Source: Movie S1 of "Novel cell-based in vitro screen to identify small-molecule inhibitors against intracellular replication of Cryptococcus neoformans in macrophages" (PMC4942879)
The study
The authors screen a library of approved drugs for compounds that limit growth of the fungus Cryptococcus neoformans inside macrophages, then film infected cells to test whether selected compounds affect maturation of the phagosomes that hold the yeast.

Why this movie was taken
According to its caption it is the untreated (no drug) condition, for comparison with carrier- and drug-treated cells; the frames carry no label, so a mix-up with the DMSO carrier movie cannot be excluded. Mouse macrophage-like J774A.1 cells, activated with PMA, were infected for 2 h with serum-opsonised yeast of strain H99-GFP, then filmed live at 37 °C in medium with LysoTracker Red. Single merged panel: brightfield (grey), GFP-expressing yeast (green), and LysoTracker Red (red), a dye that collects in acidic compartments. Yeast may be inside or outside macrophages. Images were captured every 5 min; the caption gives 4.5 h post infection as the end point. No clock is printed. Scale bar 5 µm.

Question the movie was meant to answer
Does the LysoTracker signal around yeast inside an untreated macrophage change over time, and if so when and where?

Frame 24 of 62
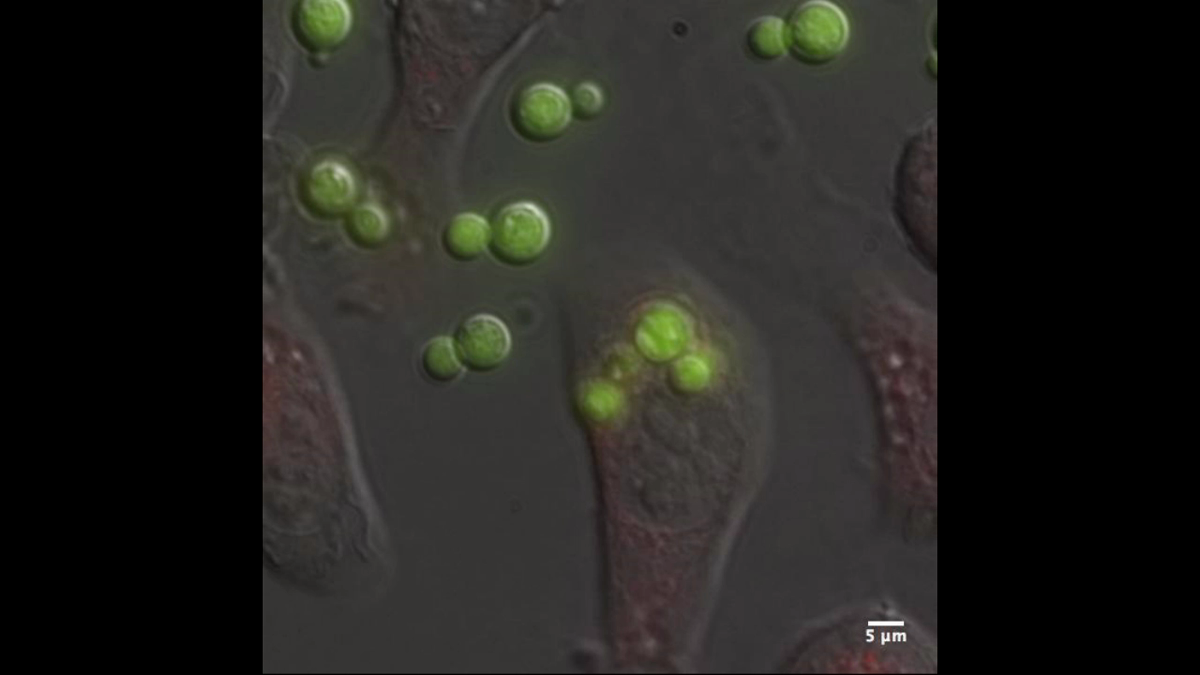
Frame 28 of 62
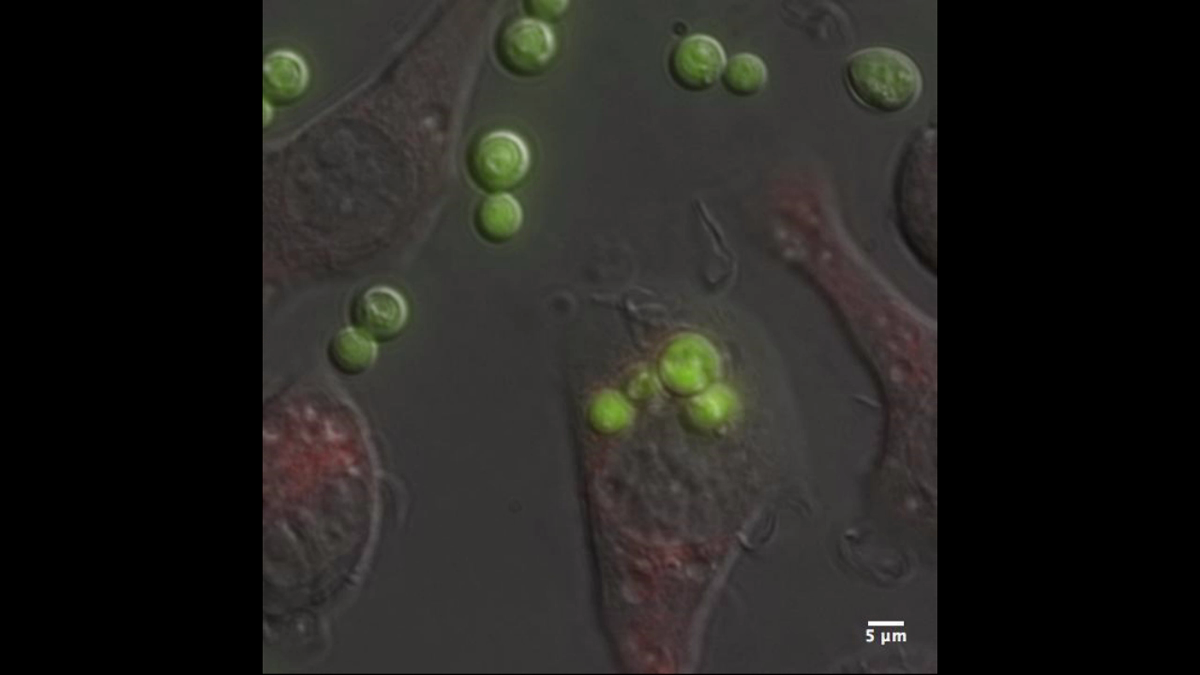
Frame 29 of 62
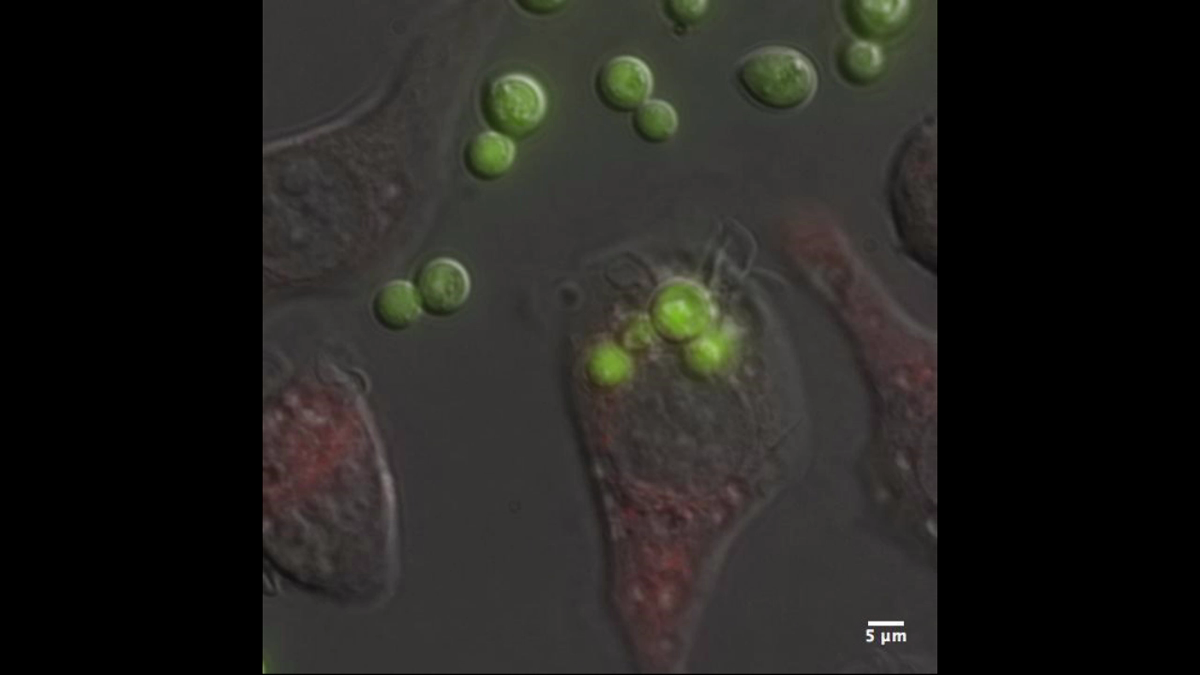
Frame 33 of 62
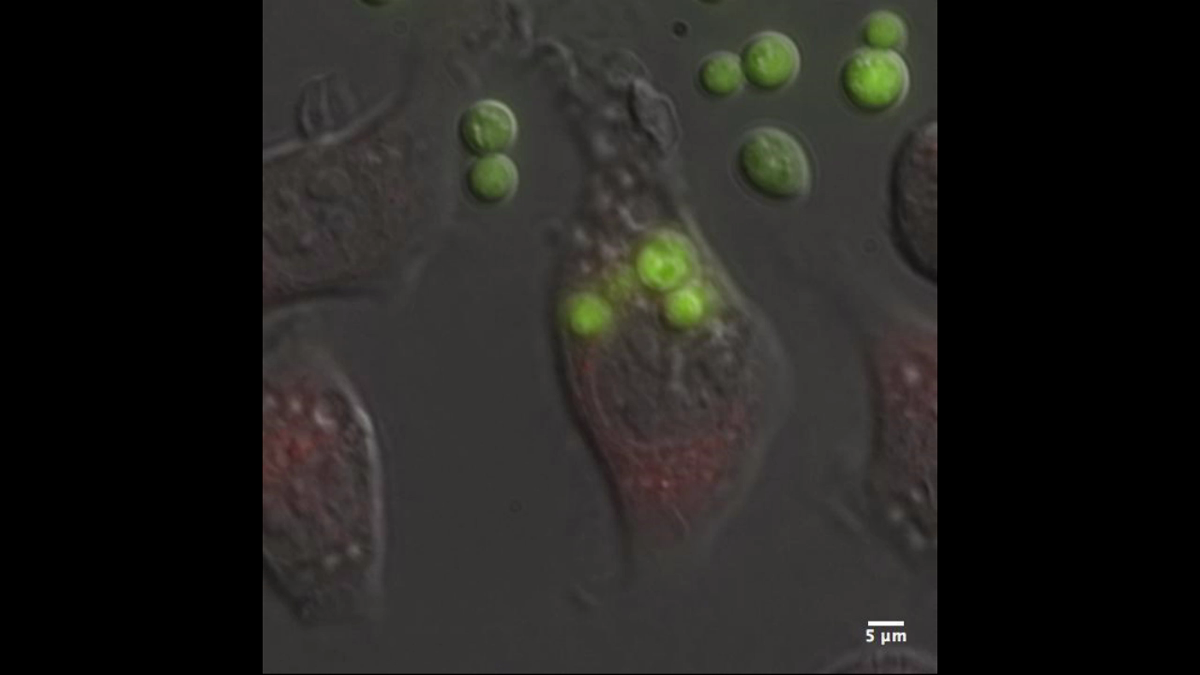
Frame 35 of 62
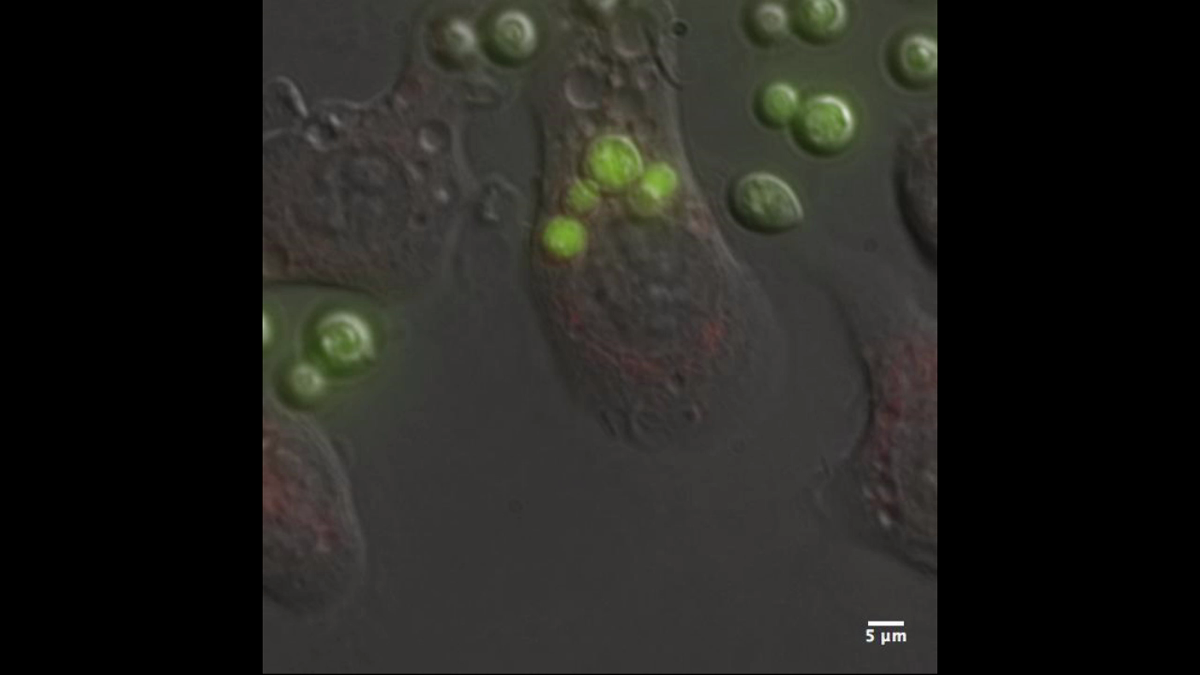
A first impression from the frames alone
Phagosomes and most acidic vesicles are parked on opposite sides of the nucleus during and after a reversal. Frames: from about frame 28 to 37 the dye lies in the tail and then in an arc behind the nucleus, while the yeast cap the other side with little dye. Similar segregation occurs at frame 9. By frames 43-46 dye is again near the yeast. Established: lysosomes usually gather near the microtubule-organising centre and fuse with maturing phagosomes. Inference: repeated polarity changes may decide when phagosomes can meet lysosomes, so a motile host could delay phagosome maturation with no fungal block on fusion. The segregation also argues against yeast and lysosomes sharing one perinuclear hub at these times. Focus shifts could hide dye near the yeast.

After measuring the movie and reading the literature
Yeast and acidic vesicles sometimes sit apart
In one wandering macrophage, the acidic vesicles moved to the opposite side of the nucleus from the swallowed yeast once clearly and once weakly, but for most of the film they lay on the yeast's own side and the yeast still did not gain red, so separation alone is a poor explanation for the missing acidification in this cell.

The film follows one macrophage carrying a cluster of green yeast. The question is whether acidic vesicles and yeast sit at opposite sides of the nucleus, and whether that explains the missing acidification.

First, what could not be tested: phagosome pH, true contact in depth, and the effect of blocking migration. There is one cell per movie.

The separation is real for part of the stated interval. After removing the red component of GFP, far-side dye rose from 114 to 295 units between frames 26 and 30 while the yeast side stayed flat. The index was +0.36 to +0.54 in frames 28-33 and held under landmark jitter. Vesicles are visible in the tail. In frames 35-37 a thin arc remains, but most summed dye is already on the yeast side. A weaker episode occurs at 6-9. Focus changes around frame 35, so later fading is less secure.

The separation is not the usual state. Dye favours the yeast side in 27 of 42 sampled frames and the far side in 11. These frames form only five stretches, so they are not independent. Yet the yeast never gain red: excess red over GFP falls from 22 at frame 1 to about 6 at the end, whereas the D9 yeast rises from about 7 to over 40 on a similar measure. The early excess may be dye lying over the yeast, or a brief signal that was lost. Sharing a side is not proof of contact, but separation is a poor explanation here. Heat-killed yeast, nearly all LysoTracker-positive, and PMC9538179 point to the live fungus; that step is inference.

The DMSO movie shows a longer separation, a bright red body 28-14 um from the yeast, and no switching.

The simplest account is that acidic vesicles redistribute as the cell changes direction while the bulky yeast cluster stays beside one face of the nucleus. In frames 28-34 the vesicles lie behind the moving nucleus, as lysosomes do in migrating dendritic cells and T cells. The rule is loose: vesicles were behind in only 14 of 26 moving frames. A possible lead of vesicle position over reversals did not beat a randomised null (p = 0.19).

The paper never comments on vesicle position in the passages read, but Fig. 4B displays this cell separated at 0.5 and 2 h, and Fig. 4C the DMSO equivalent. Fig. 5 only plots scores. What remains is a modest new case of known lysosome repositioning, seen in one cell. The idea that host motility delays maturation is not supported, though not excluded.

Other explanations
1. Motility-imposed separation delays maturation (the reader's inference): about 7% as the main cause. For: phagosome transport and lysosome encounter are coupled in PMC9512794; the DMSO yeast stays far from the bright body and stays unstained. Against: in this cell the yeast share the dye side in 27 of 42 sampled frames without gaining red; heat-killed yeast acidify in nearly all phagosomes, which argues, as population inference, that the live fungus matters. Widefield sharing of a side is not proof of contact, so it is not excluded.
2. Focus or thickness artefact: about 20% as the main cause. For: single plane, focus change at 34-35, narrow tails are thicker in widefield. Against: far signal rises 2.6-fold while near is flat at 26-30, and discrete vesicles are resolved in the tail. It probably contributes after 34. The attempted pole-width test failed.
3. GFP bleed-through or compression: under 5% for frames 28-33; a real concern for 43-60.
4. Yeast cluster displaces vesicles from its pole: cannot be the whole story, since dye shares that pole in most frames.

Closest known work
Nearest: PMC8184920 (opened, passages): acid-dye-marked lysosomes move to the rear (uropod) of migrating dendritic cells and promote myosin II contraction. Same: acidic vesicles collect in the tail of a motile leukocyte. Left as new here: one infected macrophage-like cell in which the vesicle pole changes relative to fixed yeast phagosomes.
PMC13503823 (opened, passages): endo-lysosomes accumulate at the T-cell uropod.
PMC9512794 (opened, passages): phagosomes moving faster toward the nucleus fuse and acidify faster; encounter matters, but through phagosome transport, not whole-cell reversals.
PMC10354229 (opened, passages): RUFY3 sets perinuclear lysosome clustering and migration in macrophages.
PMC9538179 (opened, passages): a significant number of C. neoformans phagosomes never acidify or lose acidity; S. cerevisiae phagosomes acidify.
PMC9674339 (opened, passages): in microglia lysosomes stay mostly in the soma and phagosomes fuse on arrival.
PMC5719076 (opened, passages): large phagosomes move persistently toward the nucleus.

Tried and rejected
Vesicle shift leading reversals: tested against a phase-randomised null over all lags, not significant (p = 0.19). A simple rule that dye always trails motion: rejected, 14 of 26 moving frames. Automatic outline of the host leaked into neighbours, so the pole-width test for thickness was discarded. The D9 lumen was measured at positions read by eye from a sheet; frames 16-25 gave lower values and may be misplaced, so they are not relied on. D9 GFP also falls sharply (G-B 103 to 31 by frame 4).

